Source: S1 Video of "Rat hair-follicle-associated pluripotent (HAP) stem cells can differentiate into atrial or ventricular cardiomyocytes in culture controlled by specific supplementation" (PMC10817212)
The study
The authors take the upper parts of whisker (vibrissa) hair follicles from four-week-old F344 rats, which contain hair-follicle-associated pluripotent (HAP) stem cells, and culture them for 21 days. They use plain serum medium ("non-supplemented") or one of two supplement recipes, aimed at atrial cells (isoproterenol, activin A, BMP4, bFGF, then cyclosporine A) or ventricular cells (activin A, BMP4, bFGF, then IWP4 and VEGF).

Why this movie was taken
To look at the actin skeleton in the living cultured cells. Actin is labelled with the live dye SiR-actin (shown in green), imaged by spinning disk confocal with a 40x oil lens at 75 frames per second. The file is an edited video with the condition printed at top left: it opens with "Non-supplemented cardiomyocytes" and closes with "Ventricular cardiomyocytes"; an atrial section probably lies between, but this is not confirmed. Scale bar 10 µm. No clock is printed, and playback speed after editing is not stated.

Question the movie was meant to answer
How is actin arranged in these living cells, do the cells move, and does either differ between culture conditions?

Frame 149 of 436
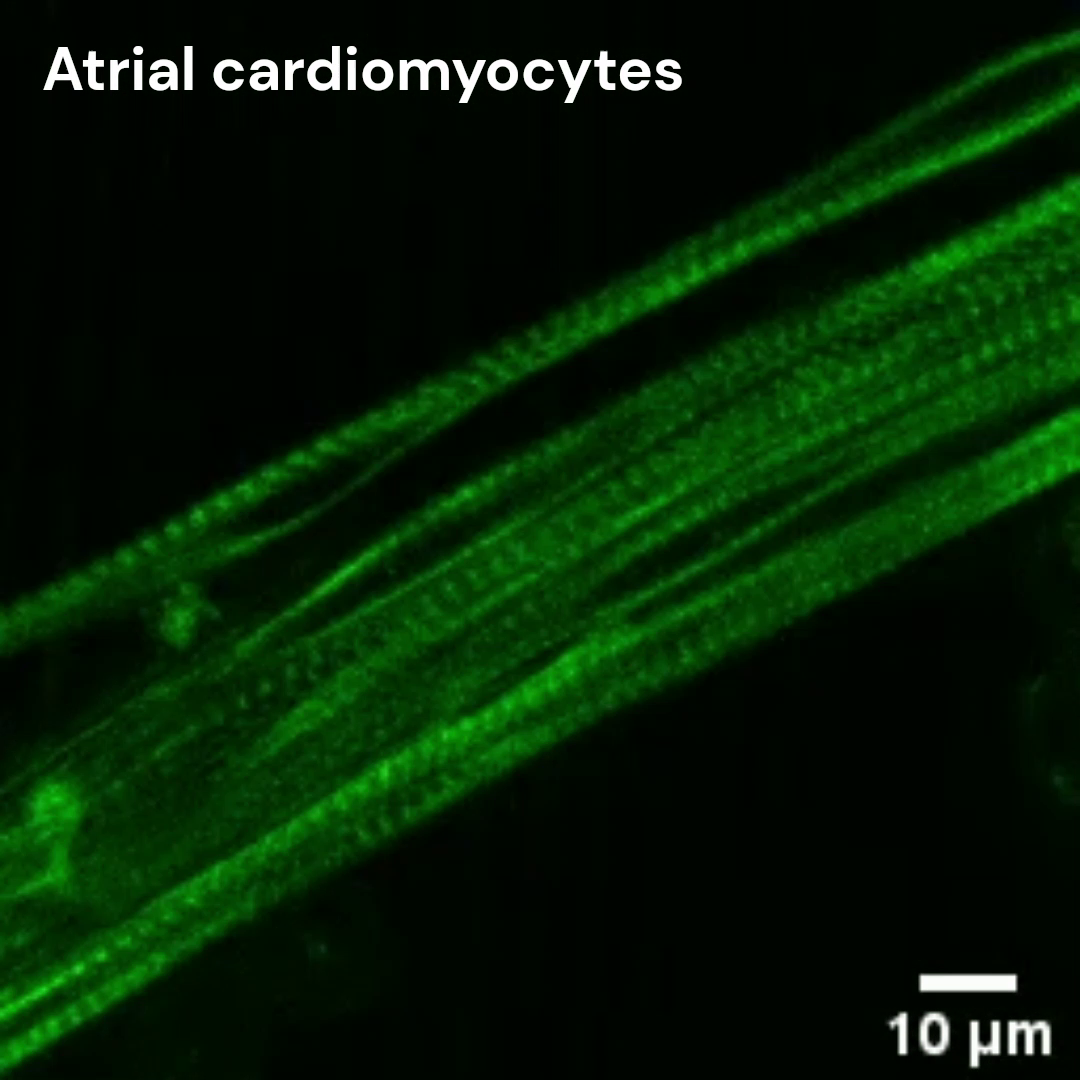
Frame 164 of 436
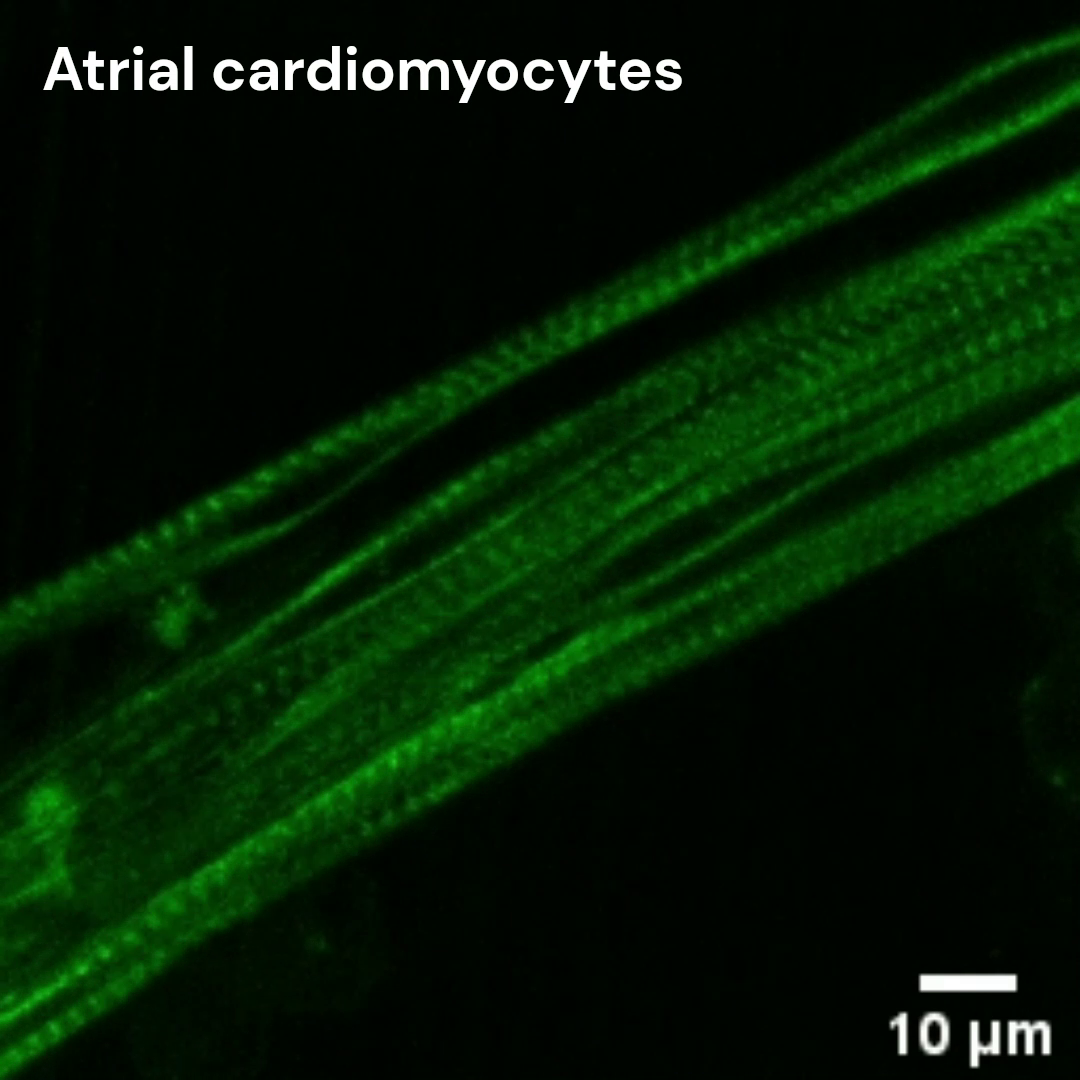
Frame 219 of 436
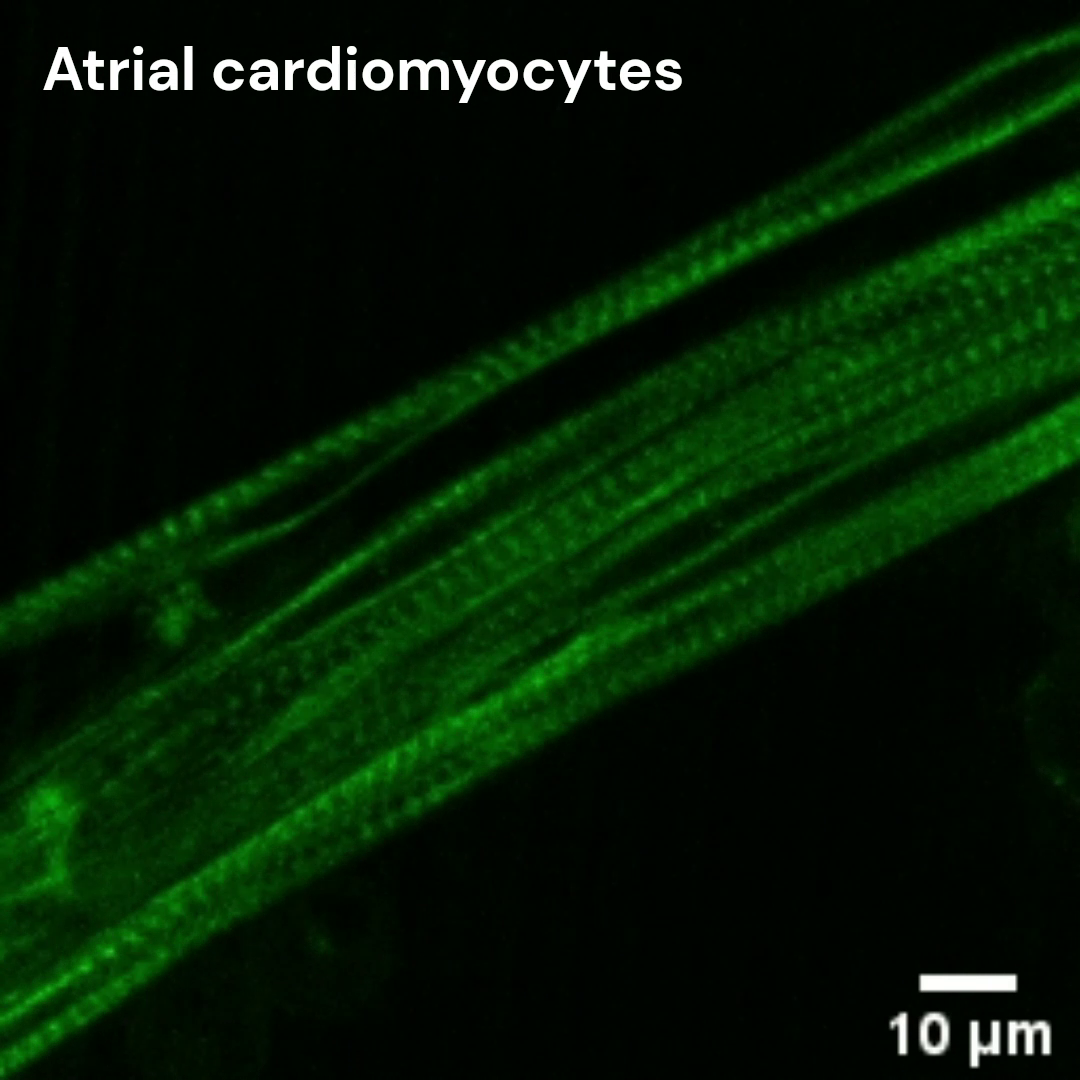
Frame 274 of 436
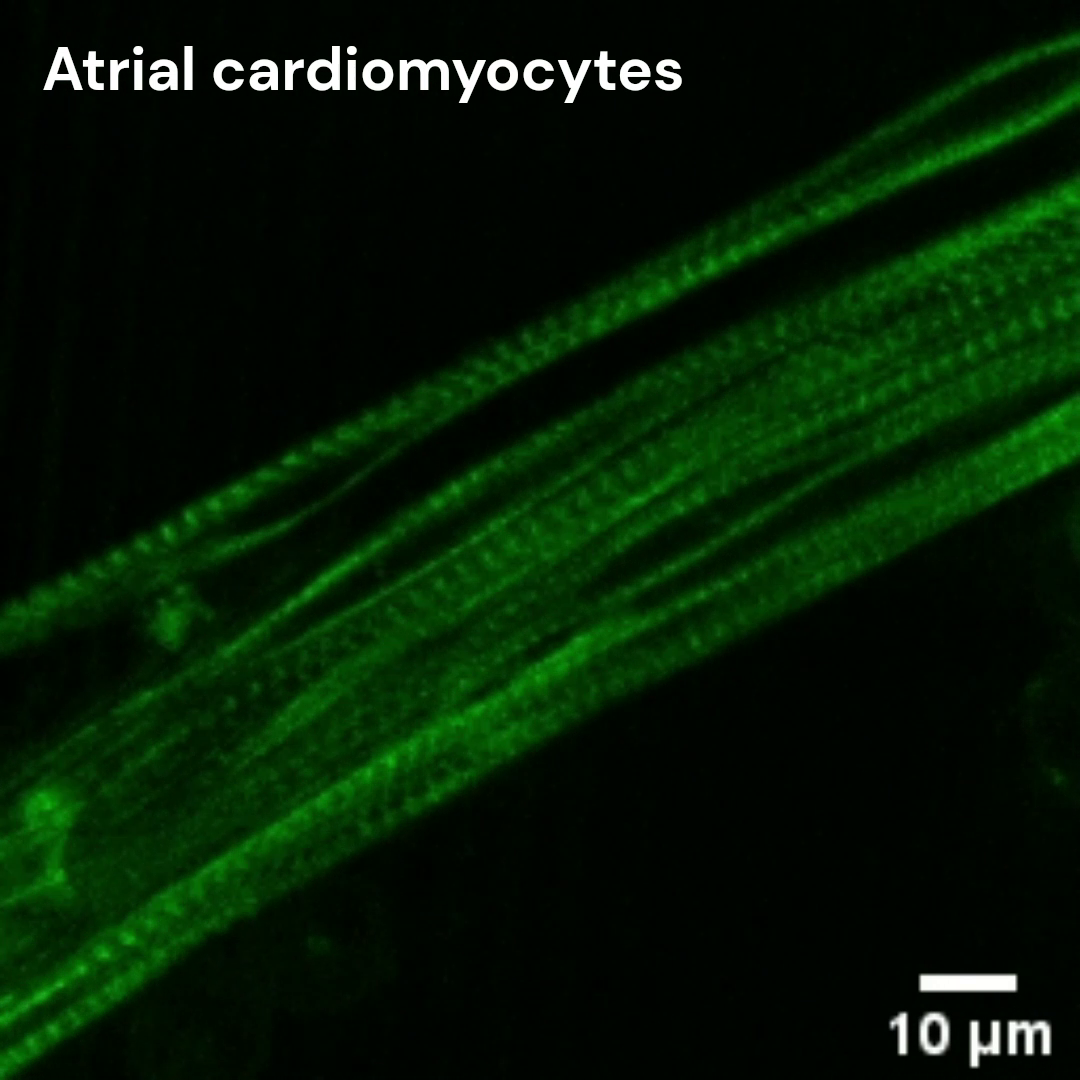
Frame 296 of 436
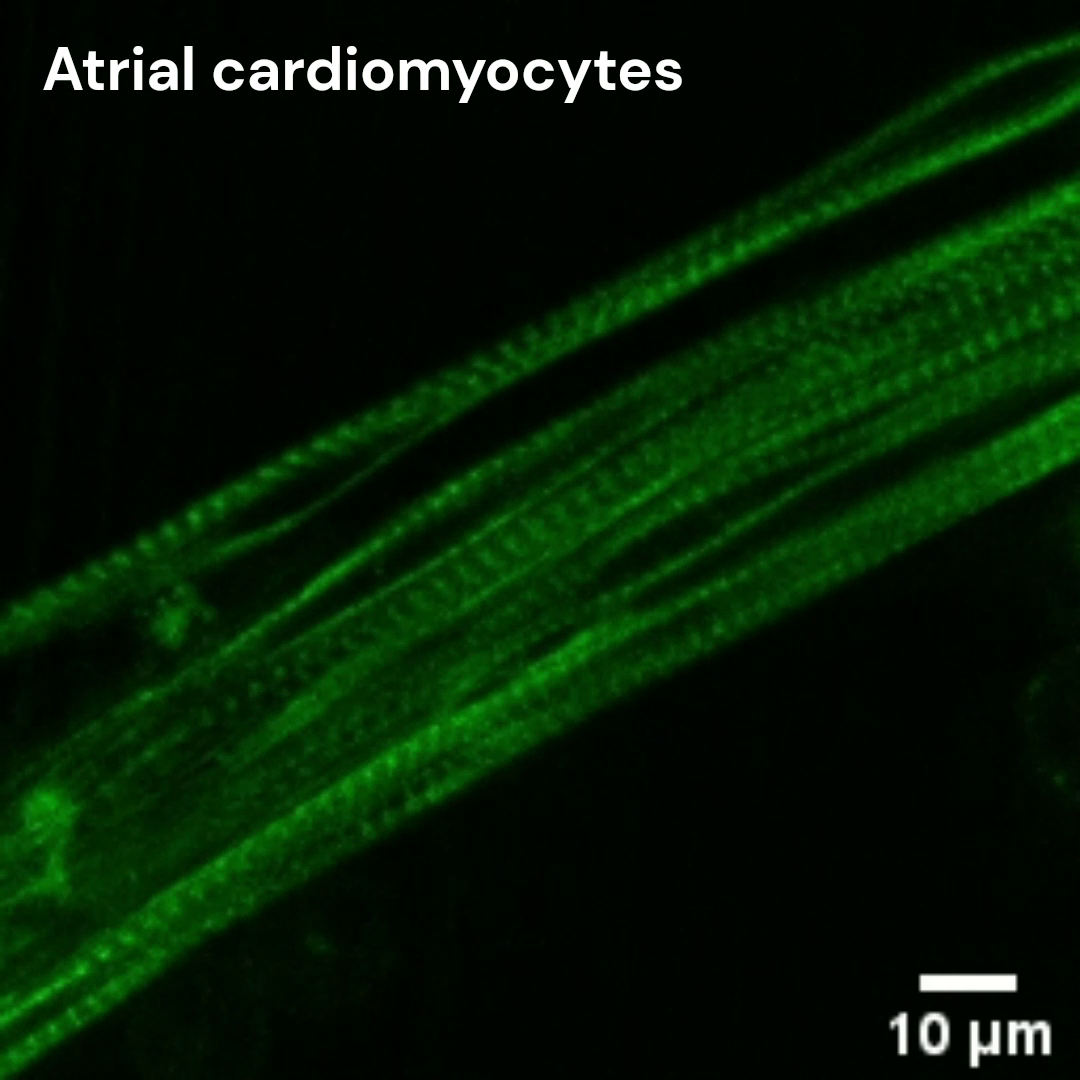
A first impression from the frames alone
Two beat sources end in an apparent 3:2 pattern after earlier drifting. In the logged onsets, late shared pulls fall near frames 231, 249, 267 and 285, and late bundle-only pulls near 229, 256 and 283. Three shared intervals (about 54 frames) therefore match two bundle intervals, and the bundle leads by about 2 frames at both coincidences. Earlier the lead was unequal (181 before 185, 207 before 214). The earlier notes call these independent sources drifting in and out of step. The late onsets would also fit two weakly coupled oscillators settling into a rational ratio, perhaps through the mechanical tug each exerts on the other. Mechanical and electrotonic coupling can both entrain beating cells in other systems. Only one full 3:2 cycle is seen and onsets are good to 1-2 frames, so chance is a serious rival.

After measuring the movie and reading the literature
Two heart-cell rhythms coexist; 3:2 locking unproven
In one group of cultured heart-like fibres two contraction rhythms pull on the same tissue, and near the end three beats of one span two beats of the other, but six beats of the slower rhythm are too few to show that the two are locked.

This single atrial-factor field contains two contraction rhythms. Tracking separates them. Source A pulls the lower strand, with the upper strand moving about two frames later; source B pulls the broad bundle and its clumps sideways. When B fires alone, the right end of the lower strand hardly moves while clumps and bundle shift 7-9 half-size pixels. Ten A beats and six B beats are seen. Three B beats are isolated; three overlap A and depend on unmixing, which is stable to about 0.1 frame when any training beat is left out.

A onsets are 158.5, 169.8, 185.1, 199.7, 213.7, 229.7, 248.5, 266.4, 283.7; B onsets 160.6, 181.4, 206.5, 228.6, 256.2, 283.6. The late arithmetic holds: three A intervals span 54 frames, two B intervals about 55. The constant two-frame lead does not: B leads by 1.1 and then 0.1-0.2 frames. A B beat at 160.6 must be added.

Locking is not shown. B's position in A's cycle runs 0.18, 0.76, 0.48, 0.93, 0.43, 0.97, and the last four alternate as 3:2 requires. Independent oscillators with the same trends do this in 1-2% of runs, but in 4-6% once window and ratio are allowed to vary; sliding the real B series does as well in 28% of shifts. A's interval does not depend on whether B falls inside it (6 against 3 intervals, p 0.90). Equally, the test is weak: with 0.06-cycle jitter it would detect real locking in only 26% of runs. So the record cannot separate weak coupling, coincidence, or 3:2 conduction block. Tests that could are a long timestamped recording, stretch or pacing, blocking of gap junctions or myosin, and calcium imaging; none can be done on this file.

A's slowing, from about 11 to 17-18 frames, is supported (p 0.009, 8 intervals). B's is suggestive only (p 0.067, 5 intervals). The cause is untested; light is one possibility.

Elsewhere, 41 of 43 active tiles in S2 atrial and 115 of 136 in S2 ventricular follow one rhythm, and S1 ventricular has three shared beats. S2 non-supplemented has differently timed sites in a few weak tiles. The paper plots none of this and cites S1 for a functional syncytium, which this one field does not fully fit. The nearest opened paper, PMC8313529, already shows two beating sources that drift and then synchronise mechanically. What is left is a two-rhythm field in hair-follicle-derived cells, with an unproven 3:2 ending.

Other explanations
(1) Weak coupling settling into 3:2, about 15%. For: the last four B beats alternate between A-phase about 0.45 and 0.95, and B visibly drags A's tissue. Against: one full cycle with about half a cycle before it, window picked afterwards, no dependence of A's interval on B (9 intervals, low power). Mechanical entrainment summarised in PMC5797104 took about 15 minutes, but PMC8313529 reports synchrony at once under compression.
(2) One driver with 3:2 Wenckebach-like conduction from A to B, about 10%. For: late A-to-B delays of about 8 then 17 frames, then a missed response (from onsets). Against: the delay would be nearly a whole A cycle; B intervals are nearly equal (27.7, 27.2); earlier delays do not follow the sequence. Not excluded, and not separable from (1) with this record.
(3) Tracking or editing artefact, about 5%. Against: onsets stable under leave-one-beat-out, no duplicate frames. A playback slow-down would widen beats as much as intervals; isolated A beats go from 3.3 frames (169.8) to 3.6-3.7 (248-266), though one reaches 4.3 (213.7), while intervals go from 11 to 18. Raw timestamps were not available.
(4) Slowing from laser light or temperature, compatible with any of the above. Signal falls from 31 to 28 in the first ten frames. S2 atrial and ventricular, phase contrast, show no progressive slowing after the first interval (6-7 and 12-14 frames), but these are different fields without matched illumination. Untested.

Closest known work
Nearest: PMC8313529 (opened by passages): two human cardiac spheroids beat independently at 0.86 and 1.54 Hz with phase overtaking, then synchronised on compression without direct contact. Same: two sources, drifting phase, mechanical link. Different: controlled coupling, synchronous beating, no 3:2 in the passages read.
PMC3123623 (opened by passages): two cardiomyocytes linked by a fibroblast synchronise, then lose and regain synchrony within 30 beats. Same: two rhythms in linked cells, intermittent relation. Different: no 3:2 in the passages read.
PMC5797104 (opened by passages): theory of mechanical pacing with spontaneous, bursting and entrained regimes. Different: external probe, minutes to entrain.
PMC8178324 (opened by passages): two joined clusters share a longer interval. Different: common rhythm after 3 days.
PMC517946 (opened by passages): two independent rat myocytes synchronise about 90 minutes after contact.
Left as new: two rhythms in one strand group from hair-follicle cells, one field only. Nine searches found no n:m locking report in such cells; work outside the open archive was not reachable.

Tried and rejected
Dense flow with ICA failed on S2 (codec flicker) and was noisy on S1; replaced by patch tracking and by tile activity, which recovers beats in every section plotted. A whole-frame difference measure showed no beats in S1 non-supplemented; that section was not tracked, so nothing is claimed. lowstrand_L and bundle_mid jump by about a striation during beats and were not used. Dependence of A's interval on B: none found, p 0.90. My earlier wording that both rhythms slow is narrowed: B's slowing is not significant. Measurement jitter leaves the late concentration at 0.84-0.99, so at the low end it would be unremarkable.

